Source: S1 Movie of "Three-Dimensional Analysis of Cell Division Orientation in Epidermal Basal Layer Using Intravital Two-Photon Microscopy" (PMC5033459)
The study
The authors set up non-invasive imaging of skin on the back, ear, hind paw and tail of living, anaesthetised adult hairless mice, and compare epidermal structure and the behaviour of basal keratinocytes, the cells that replenish the epidermis, between these sites.

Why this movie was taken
It is the basic time-lapse of the dorsal (back) epidermis, with the skin held gently between two ring magnets. The mice are R26H2BEGFP hairless, with no other treatment: histone H2B-EGFP (green) marks chromatin in the nuclei of all cells. A second harmonic signal from dermal collagen was also recorded; the paper does not say whether the faint magenta here is that signal. Left panel: cropped observation area, with red rectangles marking four cells. Right panels: magnified views of those areas, cell1 to cell4. One frame every 3 min, clock printed from 0 to 240 min. Scale bars 50 µm (left) and 5 µm (right). The exact depth is not stated for this movie.

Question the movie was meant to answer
What do the nuclei and their chromatin do over four hours in living back epidermis, and do any cells change position?

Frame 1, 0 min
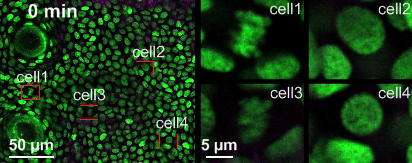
The back epidermis renews itself from its basal keratinocytes, which divide on the basement membrane while some of their progeny detach, move up, differentiate and are eventually shed. Division has to balance loss without opening the barrier. H2B-EGFP is built into nucleosomes, so it reports where chromatin lies and how tightly it is packed, but not the cell borders or cytoplasm. The dense sheet of small oval nuclei suggests a plane in or near the basal layer, and the two rings of concentrically arranged nuclei are probably hair follicles cut across. The movie will test whether these cells divide, reshape their chromatin or change neighbours over four hours.

At the start most keratinocytes are in interphase, with smooth-edged nuclei and finely mottled chromatin. Cell1 and cell3 are already in mitosis: their chromatin has condensed into ragged-edged masses with projecting chromosome arms and no smooth nuclear outline, fitting prometaphase or metaphase. Cell2 and cell4 still have intact, rounded nuclei, and cell4 has chromatin-poor patches that may be nucleoli. Cell4 is dimmer and rounder than its elongated neighbours; it could be preparing to divide or lie at a slightly different depth, and one frame cannot tell which.

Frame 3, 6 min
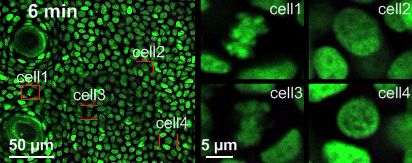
Cell4 is probably entering prophase. Its finely mottled chromatin becomes coarser over 3 to 6 min, gathering into brighter strands and a denser rim around darker gaps, while the nucleus stays round and smooth-edged. That fits chromosomes starting to compact, in other cells the work of condensin, inside a nuclear envelope that is still intact. Cell2 keeps its even texture. A small focus shift could contribute, since the nucleus beside cell1 changes profile and one beside cell2 reveals a dark, nucleolus-like spot, so cell4 needs to keep condensing to settle this.

Cell1 and cell3 hold their chromosomes in a single ragged band, with no separation into two sets. Cell1's band keeps almost the same angle, changing by only about 3°, so its spindle shows no clear turn yet. Both are probably in late prometaphase or metaphase, when the spindle checkpoint typically restrains anaphase until every kinetochore is attached. The surrounding keratinocytes show no clear neighbour exchange.

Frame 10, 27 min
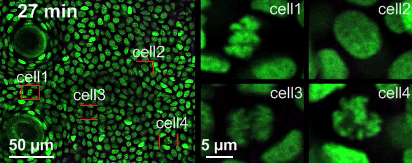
Cell3 has probably entered anaphase: its single plate persists through 21 min, looks broad and faint at 24 min, and at 27 min is two parallel chromatin bands about 4 to 5 µm apart. In other cells, a satisfied checkpoint lets APC/C trigger separase to cut cohesin, freeing sister chromatids for the spindle to pull apart. Both sets lie in the imaging plane, which suggests a division parallel to the skin surface.

Cell4 confirms the prophase reading. Its chromatin coarsens gradually to 18 min, then the smooth nuclear outline is lost by 21 to 24 min and chromosome arms project around dark gaps. The envelope has probably broken down, letting microtubules reach the kinetochores: prometaphase.

Cell1's plate swings about 35° one way by 9 to 12 min and returns by 27 min, so its spindle is probably rocking in the plane of the skin, with no clear anaphase yet. Cell2 remains in interphase.

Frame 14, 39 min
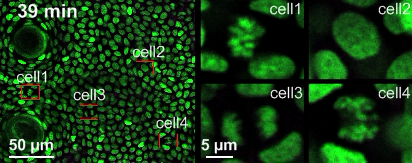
Cell3's spindle carries its sister chromatids toward opposite poles, confirming anaphase. The sets are roughly 4.5 µm apart at 27 min and nearly 7 µm at 39 min, with little gain in the last 3 min, while each becomes a narrower, more compact band. In other cells, kinetochore microtubules shorten and the spindle then elongates; nuclear labelling alone cannot divide the credit. No cleavage furrow can be seen with this marker.

Cell4's chromosomes rearrange around a dark central space by 30 min, then gather into two opposed masses by 36 min. This could be anaphase, but no compact plate came first, chromatin still lies between the masses, and their spacing does not grow by 39 min. Prometaphase chromosomes surrounding the spindle, seen in section, is at least as likely.

Cell1's plate keeps changing tilt and shape without splitting, so anaphase onset remains delayed relative to cell3, perhaps by incomplete attachment. Cell2 stays in interphase, with no clear neighbour exchange.

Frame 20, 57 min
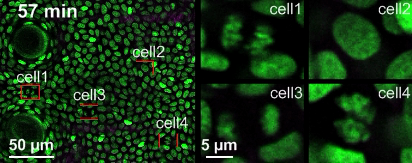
Cell1 has finally entered anaphase. Its chromosomes stay in one ragged plate through 48 min, appear as a cluster of separate spots at 51 min and a dim, open ring at 54 min, and form two sets about 5.5 µm apart at 57 min. The spots and ring are probably the plate and separating chromatids cut at a changing angle or depth, so onset falls between 48 and 57 min. This cell held condensed chromosomes for at least 48 min, and its rocking spindle ends with both sets in the imaging plane.

Cell3's sets move from nearly 7 to about 8 µm apart, slower than at first, consistent with late anaphase or telophase. They remain compact, with no sign yet of nuclear re-expansion. One set fades and recovers, probably because it lies at a slightly different depth.

Cell4's two masses stay joined and hold at about 4.5 to 5 µm without moving steadily apart, which argues against anaphase and favours prometaphase. Cell2 stays in interphase, and neighbours hold their places.

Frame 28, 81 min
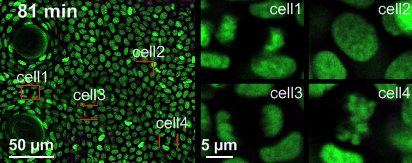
Cell1's spindle completes the main chromosome separation, quickly and then more slowly. Its sister sets move from about 5.5 to 7 µm apart in the first 3 min and reach about 9 µm by 81 min, while each tightens into a more compact mass. This fits anaphase passing toward telophase. Both sets nearly vanish at 72 and 78 min and return at 81 min, so they probably left the focal plane rather than decondensed.

Cell3's sets drift only slightly farther apart, to about 9 µm. One broadens into a smoother, curved body, perhaps the start of telophase decondensation and envelope reassembly, though its sister stays narrow and uneven.

Cell4's two masses merge into one chromosome cluster that passes through C-shaped and ring-like sections to a ragged, elongated array with projecting arms. That rules strongly against the earlier anaphase option: about an hour after probable envelope breakdown, its chromosomes still appear to be congressing or turning with the spindle. Cell2 remains in interphase, with no clear neighbour exchange.

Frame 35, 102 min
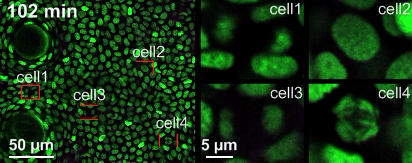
Cell4 has probably just entered anaphase, about 80 min after probable envelope breakdown. Its chromosomes stay in a ragged, elongated array through 96 min, broaden at 99 min, and by 102 min form an open rosette about 8 to 9 µm across. The brightest chromatin lies along two facing flanks with gaps between them, and strands point inward from each flank toward a dark centre. This fits sister chromatids starting to part with their arms still trailing. A prometaphase spindle turned end-on can also look like a ring, and no fully separate sets are visible yet. A prolonged checkpoint arrest would explain the delay.

Cell1's sister sets drift from about 9 to 11 µm apart and look rounder, fitting late anaphase or telophase, although the dimming of one set probably reflects depth. Cell3's sets stay about 9 µm apart, so its spindle has finished separating them. The broader set keeps its smooth outline, supporting telophase, but both sets dim together with neighbouring nuclei at 87 and 102 min, so the dimming is not evidence of decondensation.

Cell2 stays in interphase, and neighbours hold their places.

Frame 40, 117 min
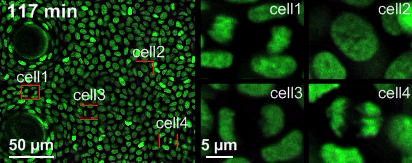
Cell4 is clearly in anaphase, about 80 min after probable envelope breakdown. Its chromosomes form two opposed sets about 5 µm apart at 105 min, still joined by strands, and a clear gap opens by 108 min. Separation then slows, reaching 6 to 6.5 µm, with arms trailing toward the midzone as kinetochores lead them poleward. As in cell1 and cell3, both sets lie in the imaging plane. A companion three-dimensional movie of this same cell shows the two sets side by side just above the dermal collagen, so this is a basal keratinocyte dividing roughly parallel to the skin surface.

Cell2's chromatin, even until now, turns coarser with darker gaps by 114 to 117 min inside a smooth outline. This may be early prophase, but cell1's brightening at 117 min suggests a focus shift, so it needs to persist.

Cell1's sets remain about 11 µm apart; their larger profiles could reflect depth or early decondensation. Cell3's sets stay about 9 µm apart, the broader one still smooth and curved, consistent with telophase. Neighbours hold their places.

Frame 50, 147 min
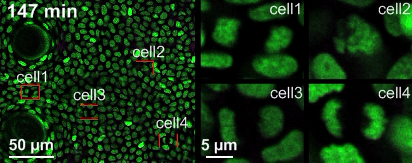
Cell2 has entered mitosis, confirming the tentative prophase reading. Its chromatin coarsens into distinct strands by 132 min, the outline grows uneven at 138 min, and by 141 to 147 min clumps and probable chromosome arms project from a ragged mass. The envelope has therefore probably broken down between 132 and 141 min, in other cells driven by Cdk1-led disassembly of lamina and pores. Condensation to breakdown takes roughly 20 to 25 min, similar to cell4.

Cell4's spindle moves its sister sets from about 6.5 to between 7.5 and 8 µm apart by 132 min, then hardly farther. The trailing arms and bridging strands are drawn in, leaving two smoother crescents with their hollow sides facing the midzone, as expected when centromeres lead. This fits late anaphase approaching telophase.

Cell3's curved set fills out into an oval of about 16 µm², up from about 11 µm² an hour and a half earlier, probably a re-expanding daughter nucleus, while its sister stays narrow. Cell1's sets also look larger in most frames from 135 min, about 13 to 15 µm² against 8 to 10 µm² before, so they too are probably re-expanding, although depth still changes their profiles. Both pairs stop separating and ease slightly closer. Neighbours hold their places.

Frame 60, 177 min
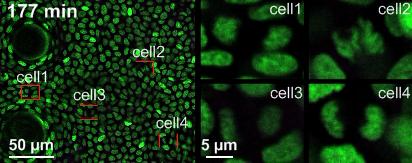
Cell2 is in prometaphase, with its spindle still trying to capture and align its chromosomes about 35 to 45 min after probable envelope breakdown. Its ragged mass stretches into an irregular band by 156 min, opens into a C shape at 162 min, then becomes two lobes with fanned-out arms by 168 to 177 min. The lobes stay joined and never form a compact plate first. As in cell4 earlier, they are more likely chromosomes around a turning spindle than separating sisters, although early anaphase cannot be excluded from the last frame alone.

Cell4's spindle has finished separating its sister sets, which peak near 8 µm and ease to about 7.5 µm by 177 min. The hollow-sided crescents broaden modestly, fitting telophase. Cell3's oval daughter has grown to about 18 µm², yet it and cell1's daughters remain smaller than nearby interphase nuclei of about 21 to 25 µm² two hours or more after anaphase began, so nuclear re-expansion is slow here. Cell3's pair is now about 8 µm apart and cell1's about 10 µm. Cell1's pair fades at 162 min and recovers, a focus shift rather than decondensation. Surrounding keratinocytes show no clear neighbour exchange.

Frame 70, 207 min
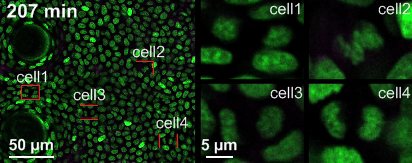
Cell2 is still in mitosis without a completed separation, some 65 to 75 min after probable envelope breakdown, which makes anaphase at 177 min unlikely. Its joined lobes become a lumpy, zigzag band by 183 to 192 min that persists through 201 min, so the chromosomes are probably still congressing around a tilting spindle while the checkpoint holds. At 207 min the mass is more compact, with a narrower oblique band beside a broader one. Cell4 looked similarly ambiguous just before its sets parted, so early anaphase is possible, but the bands remain joined and the dimmer signal suggests some depth change.

Cell4's daughters draw closer, from about 7.5 to 7 µm, while their hollow sides become slightly shallower. Distances between interphase neighbours checked beside cell1 and cell3 stay steady, so the tissue there is not shrinking; the daughters probably settle back as the stretched division shape relaxes, which nuclear labelling cannot prove. Cell3's oval daughter holds at about 18 µm², having stopped growing, and its sister stays rod-like. Cell1's daughters keep their spacing and remain small. No neighbour exchange is evident.

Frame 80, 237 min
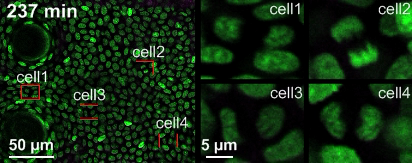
Cell2 has entered anaphase, roughly 75 to 85 min after probable envelope breakdown, close to cell4's timing. Its joined bands broaden at 213 min and open into a ring at 216 min. By 222 min two sets are joined only by strands along the sides, and a clear gap follows by 228 min. The sets then move from about 5 µm apart at 222 min to about 6 µm by 237 min, while the arms trailing toward the midzone shorten. The ring is probably early anaphase, with trailing arms surrounding the spindle. Cell4's rosette had the same form, so cell1's dim ring at 54 min probably combined this stage with a depth change. One set is dimmer, so the division may tilt slightly, but it still runs mostly parallel to the skin surface.

The other three pairs barely change in this interval: cell1's daughters stay nearly 10 µm apart, cell3's about 8 µm and cell4's about 7 µm, with little further enlargement. All four divisions thus leave their daughter chromatin side by side, while surrounding keratinocytes show no evident neighbour exchange; daughter fate remains unknown.

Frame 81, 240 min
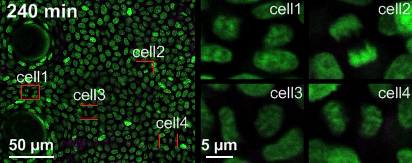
Cell2 is still in anaphase as the movie ends. Its sister sets stay about 6 µm apart with no clear gain in 3 min, and short chromosome arms still trail toward the midzone, so its chromatin has not begun to re-expand. Cell4's daughters look more mottled, but an adjacent blurred nucleus vanishes while another sharpens, so this is mostly a depth change. They lie about 7 µm apart. Cell1's and cell3's daughters keep their spacing.

Over four hours, two keratinocytes (cell2 and cell4) went from an intact nucleus into division, and each took about 75 to 85 min from probable envelope breakdown to anaphase. Chromatin separated within minutes, but daughter nuclei were slow to regain interphase size. The three earlier pairs each drew back together by about 1 to 1.5 µm after their widest separation. All four pairs separated mostly parallel to the skin surface, which would add cells within the layer; in a companion three-dimensional movie, cell4's daughters are still side by side just above the collagen at 240 min. Surrounding nuclei kept their positions, typically shifting by less than 1 µm relative to those around them. H2B-EGFP cannot show cytokinesis, and four hours is too short to reveal whether any daughter later leaves the layer.

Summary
The back epidermis replaces shed cells through division of its basal keratinocytes, and H2B-EGFP follows the chromatin of four dividing cells. A companion three-dimensional movie places cell4 directly above the dermal collagen, in the basal layer; the others are probably in or near it. Cell1 and cell3 were already in mitosis at 0 min. Cell3 entered anaphase by about 27 min; cell1's plate rocked until its chromatids separated between 48 and 57 min. Cell4 began condensing its chromatin by 3 to 6 min, probably lost its nuclear envelope at 21 to 24 min and entered anaphase at about 102 to 105 min. Cell2 followed later, with probable envelope breakdown at 132 to 141 min and anaphase at about 216 to 222 min. Spindles thus took far longer to align chromosomes, probably under checkpoint control, than to part them: clear gaps opened within minutes, and separation then slowed. Daughter nuclei re-expanded only partly over hours, and the three earlier pairs drew back together by about 1 to 1.5 µm. Each pair separated mostly parallel to the skin surface, which would add cells within the layer, while surrounding nuclei largely kept their places.

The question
The movie answers the chromatin part clearly. Nuclei condense, lose their outlines, arrange chromosomes around a spindle and separate them. Cell4 shows the sequence best (0, 39, 102 and 177 min); cell2 repeats it from 102 to 240 min, and cell3 shows separated sisters at 39 min.

It answers the position part only partly. Sister chromatin moves apart by 6 to 11 µm and then eases closer. Among 328 nuclei that could be followed from 0 to 240 min, the typical shift relative to nearby nuclei was under 1 µm, and no adjoining pair parted by more than 5 µm. Not every nucleus was tracked, focus drifts, and a single plane can miss upward movement, although cell4's daughters do stay on the collagen. The cells were selected for display, so division rate cannot be inferred, and four hours may miss slow detachment.

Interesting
1. *Long mitosis.* Cell2 and cell4 took about 75 to 85 min from probable envelope breakdown to anaphase. For comparison, even cultured A549 cells slowed by low-dose nocodazole averaged about 35 to 38 min in mitosis [PMC3180452]. The delay could reflect normal tissue mechanics, or cooling, anaesthesia or light stress. I am confident of the duration, not the cause. Varying skin temperature and laser dose, with a spindle reporter and checkpoint inhibition, would test it.

2. *Slow recovery and re-approach.* Cell3's oval daughter grew from about 11 to 18 µm² by 171 min and then stopped, still below a 25 µm² interphase neighbour, while its sister stayed rod-like. Its pair also closed from about 9.4 to 7.8 µm while nearby interphase nuclei kept their distances. The slow recovery and re-approach are fairly sure; the inequality may be a depth effect. Re-approach probably reflects relaxation of the stretched division shape. Z-stacks with membrane, envelope and import reporters, then lineage tracing, would help.

3. *Late orientation.* Cell1's plate swings by about 35° within the skin plane and back, yet its sisters end up side by side, perhaps because cortical cues set the final axis. Rocking is fairly sure; the cue is a guess, and in-plane divisions may have been preferentially chosen. Earlier work found mostly parallel divisions in adult back skin, and loss of LGN makes fewer divisions planar in adult snout epidermis [PMC10881154]. Three-dimensional spindle and membrane imaging with LGN or NuMA disruption in back skin would test it.

